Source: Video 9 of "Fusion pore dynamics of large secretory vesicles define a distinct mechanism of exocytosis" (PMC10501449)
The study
The authors film live salivary glands dissected from third-instar Drosophila larvae, which secrete adhesive "glue" from micron-sized vesicles that fuse with the apical cell surface. They test what actin, myosin II and BAR-domain proteins do at the fusion pore, the opening between vesicle and gland lumen.

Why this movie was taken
It is part of the localisation work on MIM (Missing-in-Metastasis), an I-BAR-domain protein. It follows one representative vesicle in a naturally secreting gland; no drug treatment or knockdown is mentioned. Left panel: Sgs3-DsRed (Glue-DsRed, shown green), the vesicle cargo, under its endogenous promoter. Middle: MIM-Emerald (magenta), tagged full-length MIM expressed from a UAS transgene with c135-GAL4. Right: merge. Spinning-disk images processed by SRRF super-resolution and projected in Z. One frame every 16 s; the clock (mm:ss) runs from -00:16 to 03:28, with zero set at vesicle fusion (second frame). Scale bar 1 µm.

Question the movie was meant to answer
Where is MIM relative to the vesicle before, during and after fusion, and does its distribution change over time?

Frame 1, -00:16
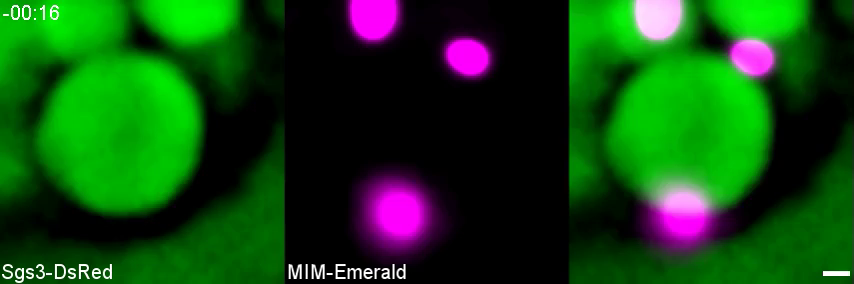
The larval salivary gland cell is about to empty one glue vesicle into the gland lumen. Its cargo, the mucin Sgs3, fills a sphere about 6 µm across with a smooth, sharp edge, so the vesicle is still closed and full. The weaker Sgs3 signal beyond the dark strip of apical cytoplasm is probably glue already released into the lumen, and the other bright bodies are vesicles waiting their turn.

In this gland, earlier work shows that a vesicle this large does not simply flatten into the apical membrane. A narrow pore opens, actin and then myosin II assemble on the vesicle membrane, and contraction squeezes out the viscous cargo while the pore stays constricted, which limits mixing of the two membranes. I-BAR proteins such as MIM bind curved membrane and actin, making MIM a candidate for shaping the pore or organising the coat.

Sixteen seconds before fusion, MIM outlines no part of the vesicle as a shell. It sits in a compact focus at the lumen-facing pole, where a pore could form, with two more foci near neighbouring vesicles. The focus may mark the future fusion site, but it could be an unrelated apical cluster, perhaps enlarged by overexpression; whether it stays there after fusion will help decide.

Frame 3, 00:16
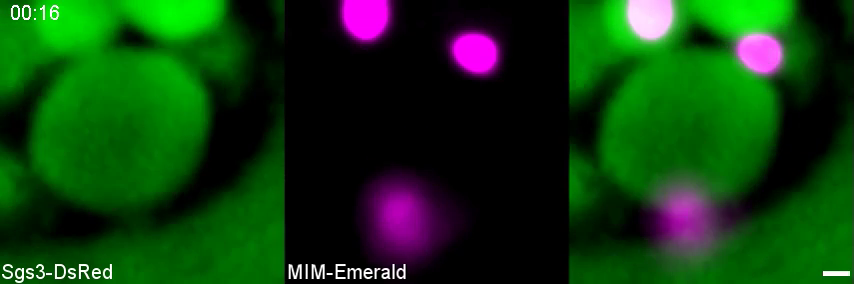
The vesicle has fused and its contents now communicate with the lumen. It swells at once, from about 6.0 to 6.5 µm across at 00:00; by 00:16 it keeps that width but has already shortened toward the lumen to about 6 µm. Its Sgs3 dims by roughly 40% in two steps, while full neighbours stay bright, which argues against bleaching. The swelling probably reflects lumen fluid entering through a narrow pore and diluting the glue; in this gland, a small dextran enters from the lumen as the pore opens, before actin coats the vesicle (PMC4686765). That much swelling alone would dilute the cargo by only about a fifth, so some Sgs3 has probably leaked out already. The lumen-facing half has dimmed more than the far half, as expected if exchange starts at the pore, and a faint Sgs3 bridge now crosses the dark strip at that pole.

MIM stays at that same pole, which supports the fusion-site reading, yet the focus weakens and spreads as fusion occurs while the two other foci remain intense. MIM is probably dispersing locally, although movement out of the imaged depth could contribute. No MIM shell forms around the vesicle.

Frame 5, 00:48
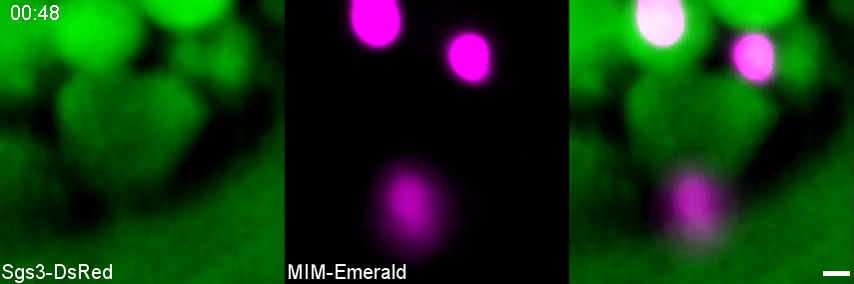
The vesicle continues to shorten toward the lumen and then begins to narrow. By 00:32 it is about 5.3 µm along that axis at nearly constant width. By 00:48 it has narrowed too, to about 5.4 by 4.4 µm, roughly half its swollen volume if it is symmetrical in depth. Its Sgs3 dims only modestly meanwhile, so the loss is now mainly bulk expulsion of already diluted glue rather than further dilution.

The rounded outline becomes angular and tapers toward the lumen-facing pole, as expected if an actomyosin coat pulls unevenly while the exit stays narrow. Neither actin nor myosin is labelled, though. In this gland an F-actin coat appears on average about 50 s after the pore opens, with wide variation (PMC10038153), so the earliest shortening may owe something to membrane tension or to the full neighbour pressing into the opposite side. The membrane is not visibly opening wide into the apical surface.

MIM stays at the tapered pole as a diffuse focus of similar brightness, slightly more compact, so the earlier weakening has not continued. This strengthens the link to the pore region: MIM still does not spread over the shrinking vesicle, where a contractile coat would act.

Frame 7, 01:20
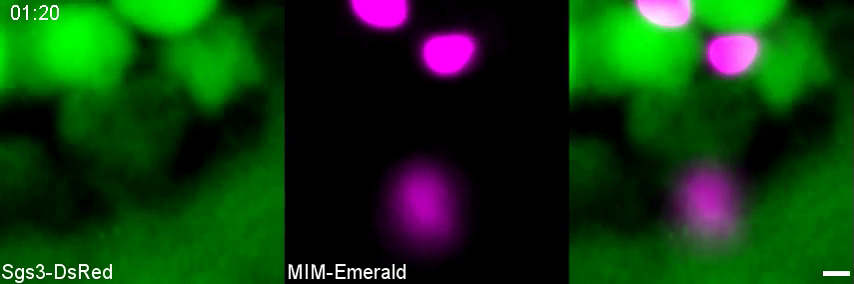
The vesicle keeps emptying through its lumen-facing end. By 01:04 it has narrowed from about 5.5 to 5 µm and tapers more clearly toward the lumen. By 01:20 its outline is ragged and its Sgs3 has faded to about two-thirds of the lumen level. The full vesicles behind it stay bright, so this is cargo loss rather than bleaching. Beside it, at the edge of the view, a second body that was compact and bright at 00:32 is now broad, dim and fading. It is probably another vesicle discharging, though it could be leaving the imaged depth; no MIM focus is visible at its lumen-facing side.

The main vesicle's visible profile now shrinks less than its Sgs3 dims. It may be thinning in depth, which a projection would show as dimming, or the remaining glue may still be diluting through the pore. Continued squeezing by an unlabelled actomyosin coat probably drives the expulsion. The membrane has not visibly flattened into the apical surface.

MIM remains at the tapered pole. It brightens at 01:04 and is dim and diffuse again by 01:20, so this is fluctuation, not sustained recruitment. Its patch, nearly 2 µm wide, marks the pore region without resolving a neck, and still no shell forms around the vesicle.

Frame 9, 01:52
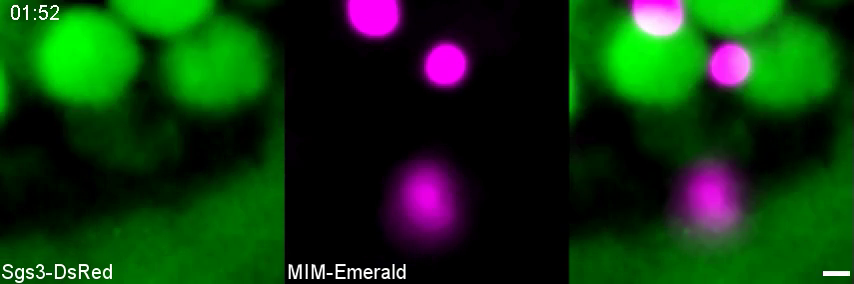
The vesicle is nearly spent. Its Sgs3 is now a faint remnant about 4 µm wide and 2 to 2.5 µm deep, separated from the lumen by a dark gap. Most of the loss shows by 01:36, with further fading by 01:52. The remnant lies toward the waiting vesicles, so the membrane has probably crumpled inside the cell while its neck emptied. The pore may instead have narrowed or closed, but the membrane is unlabelled.

The full neighbours, angular at 01:20, round up and move closer together as this vesicle empties, consistent with relief of crowding. The MIM body between them also relaxes from a wedge to a sphere about 1.5 µm across, suggesting a soft, separate compartment or aggregate rather than a second pore.

At the apical surface, MIM holds its place in the dark gap instead of following the cargo inward. It brightens by 01:36 and stays so, within its earlier fluctuations. This favours a pore-region or apical association over one with the vesicle body.

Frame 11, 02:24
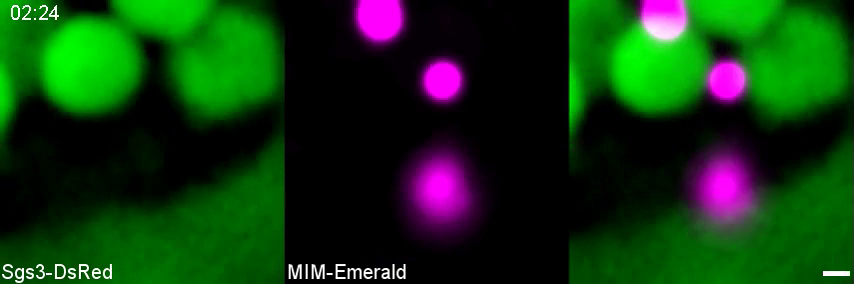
The vesicle has all but finished discharging: its remaining Sgs3 fades and narrows by 02:08 and by 02:24 is only a faint trace beside the MIM focus. That further loss makes it less likely that the pore had sealed by 01:52 with glue trapped inside, so the dark gap then was probably a neck too narrow or too empty to show cargo. The membrane itself, unlabelled, could still be crumpled beneath the surface.

The vacated space may be closing. The brightest neighbouring vesicle shifts about 0.2 µm toward the lumen and the sharp-edged MIM body beside it about 0.6 µm, perhaps passively as cytoplasm fills in.

MIM outlasts nearly all the cargo. Its apical focus is brighter by 02:08 and stays so at 02:24, with a slightly tighter core, and moves about 0.6 µm along and away from the lumen edge. This now looks like a modest sustained gain, perhaps MIM reconcentrating on remaining curved membrane as emptying ends, though a rise into the imaged depth remains possible. Still no MIM shell marks the vesicle body.

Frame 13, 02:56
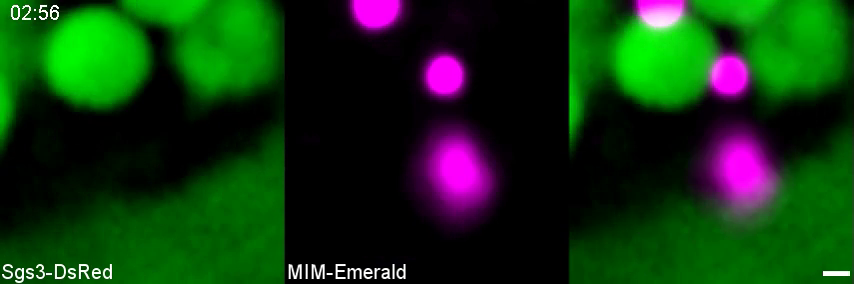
The discharged vesicle is reduced to a trace of Sgs3 on the inner flank of the MIM focus, perhaps residue held in crumpled membrane. Meanwhile the whole lumen border keeps moving into the cell, as it has on and off since fusion. Over this interval it advances about 0.3 µm near MIM and about 0.6 µm farther along, so the movement is not centred on the exit and gives no sign that retrieved membrane is pulling the surface inward. Tissue movement or filling of the lumen could each produce it.

MIM travels about 0.9 µm, inward with the border and also along it, and closes on the neighbouring MIM body by about half a micron. Moving inward with the border favours attachment to the apical membrane or residual pore region; its faster travel along it suggests some independent movement.

The neighbouring vesicle backs away from the lumen by 02:40 and only partly returns, so its earlier shift, which I read as space closing, may have been tissue movement.

MIM's core grows larger and brighter through 02:56, strengthening the case for sustained late accumulation, by recruitment or by compaction of the membrane carrying it. A change in depth could still contribute.

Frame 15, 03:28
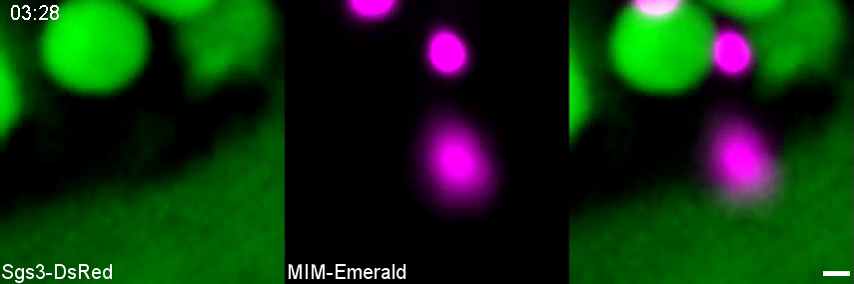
The emptied vesicle shows no sign of refilling; only a faint Sgs3 trace remains beside MIM. The neighbouring vesicle and the lumen border both shift about half a micron into the cell, mostly by 03:12, so much of this movement is probably shared tissue motion. The apical MIM focus moves about 0.3 µm the same way and remains at the border, while the neighbouring MIM body draws about half a micron away from it, reversing their earlier approach. The two therefore move partly independently.

MIM's core dims at 03:12 and only partly recovers by 03:28, so the 02:56 peak did not last. MIM nevertheless stays brighter than at any time from 00:00 to 01:52. It fell at fusion, stayed low and fluctuating while the vesicle squeezed, then recovered as emptying ended. Because the tissue keeps moving, changes in depth could explain part of this.

Across the movie, MIM sits at the lumen-facing pole before fusion, throughout emptying and afterward, never forming a visible shell. This fits a pore-region role better than one across the whole coat, though a longer-lived apical cluster, perhaps favoured by overexpression, is not excluded.

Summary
The salivary gland cell empties a large glue vesicle by fusing it with the apical membrane, then expelling its contents through an exit that never visibly gapes open. At -00:16 the vesicle is full, about 6 µm across. At 00:00 it has swollen to about 6.5 µm. By 00:16 it has begun to shorten toward the lumen and lost about 40% of its Sgs3 signal, most strongly in the lumen-facing half, probably as fluid enters and some glue leaks out. It then shrinks and becomes angular, tapering toward the lumen by 00:48. Earlier work in this gland attributes such squeezing to an actomyosin coat (PMC10038153), unlabelled here. Sgs3 is a faint remnant by 01:52 and a trace from 02:24, while full vesicles nearby stay bright, ruling out simple bleaching. The vesicle membrane's fate is not visible. MIM occupies the lumen-facing pole throughout; it weakens and spreads at fusion, fluctuates at a low level during squeezing, and recovers from 02:08. The lumen border moves 1.5 to 2 µm into the cell during the movie, and MIM moves inward with it while also travelling along it.

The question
Partly answered. MIM is at the lumen-facing pole before fusion (-00:16), becomes dimmer and more diffuse around fusion (00:00 to 00:16), stays at the tapered pole during squeezing (00:48), and remains in the apical gap as cargo disappears (01:52, 02:24) and afterward (03:28). It never forms a visible shell around the vesicle. Its location is therefore clear and fairly constant relative to the exit. Its intensity falls at fusion and rises late: every frame from 02:08 is brighter than any from 00:00 to 01:52, peaking at 02:56, although a change in depth could contribute. The movie does not resolve a pore or show whether MIM is on vesicle or apical membrane. A second body at the edge of the view, probably another discharging vesicle, shows no MIM focus, so such a focus may not accompany every event. One vesicle with overexpressed MIM cannot establish recruitment, function or typical timing; a faint shell could also go undetected.

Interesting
1. The vesicle swells at fusion (00:00) and is already shortening at 00:16. Fluid entry may hydrate the mucin and ease its release; a dextran in the lumen enters such vesicles before actin arrives (PMC4686765). I am confident of the swelling, less of the cause of the early shortening. In this gland actin coats appear on average about 50 s after pore opening, with wide variation (PMC10038153), so membrane tension could act first. Test with 3D volume measurements, a lumen dye, altered osmolarity and an actin label.

2. MIM marks the future exit at least 16 s before fusion. It might prepare a fusion site, or a pre-existing cluster might happen to lie there. Confidence is low from one event. Test by tagging endogenous MIM, following many vesicles from earlier, and comparing focus positions with chance.

3. A separate MIM body between neighbouring vesicles wedges by 01:20 and rounds by 01:52. It resembles the cytoplasmic MIM clusters in another movie of this study, which deform between vesicles and can merge; some there look diffuse before they sharpen, so the diffuse apical focus here could be a similar cluster partly out of the plane. The shape change is clear; what the clusters are is not. Test with endogenous tagging, FRAP, organelle markers and correlative electron microscopy.

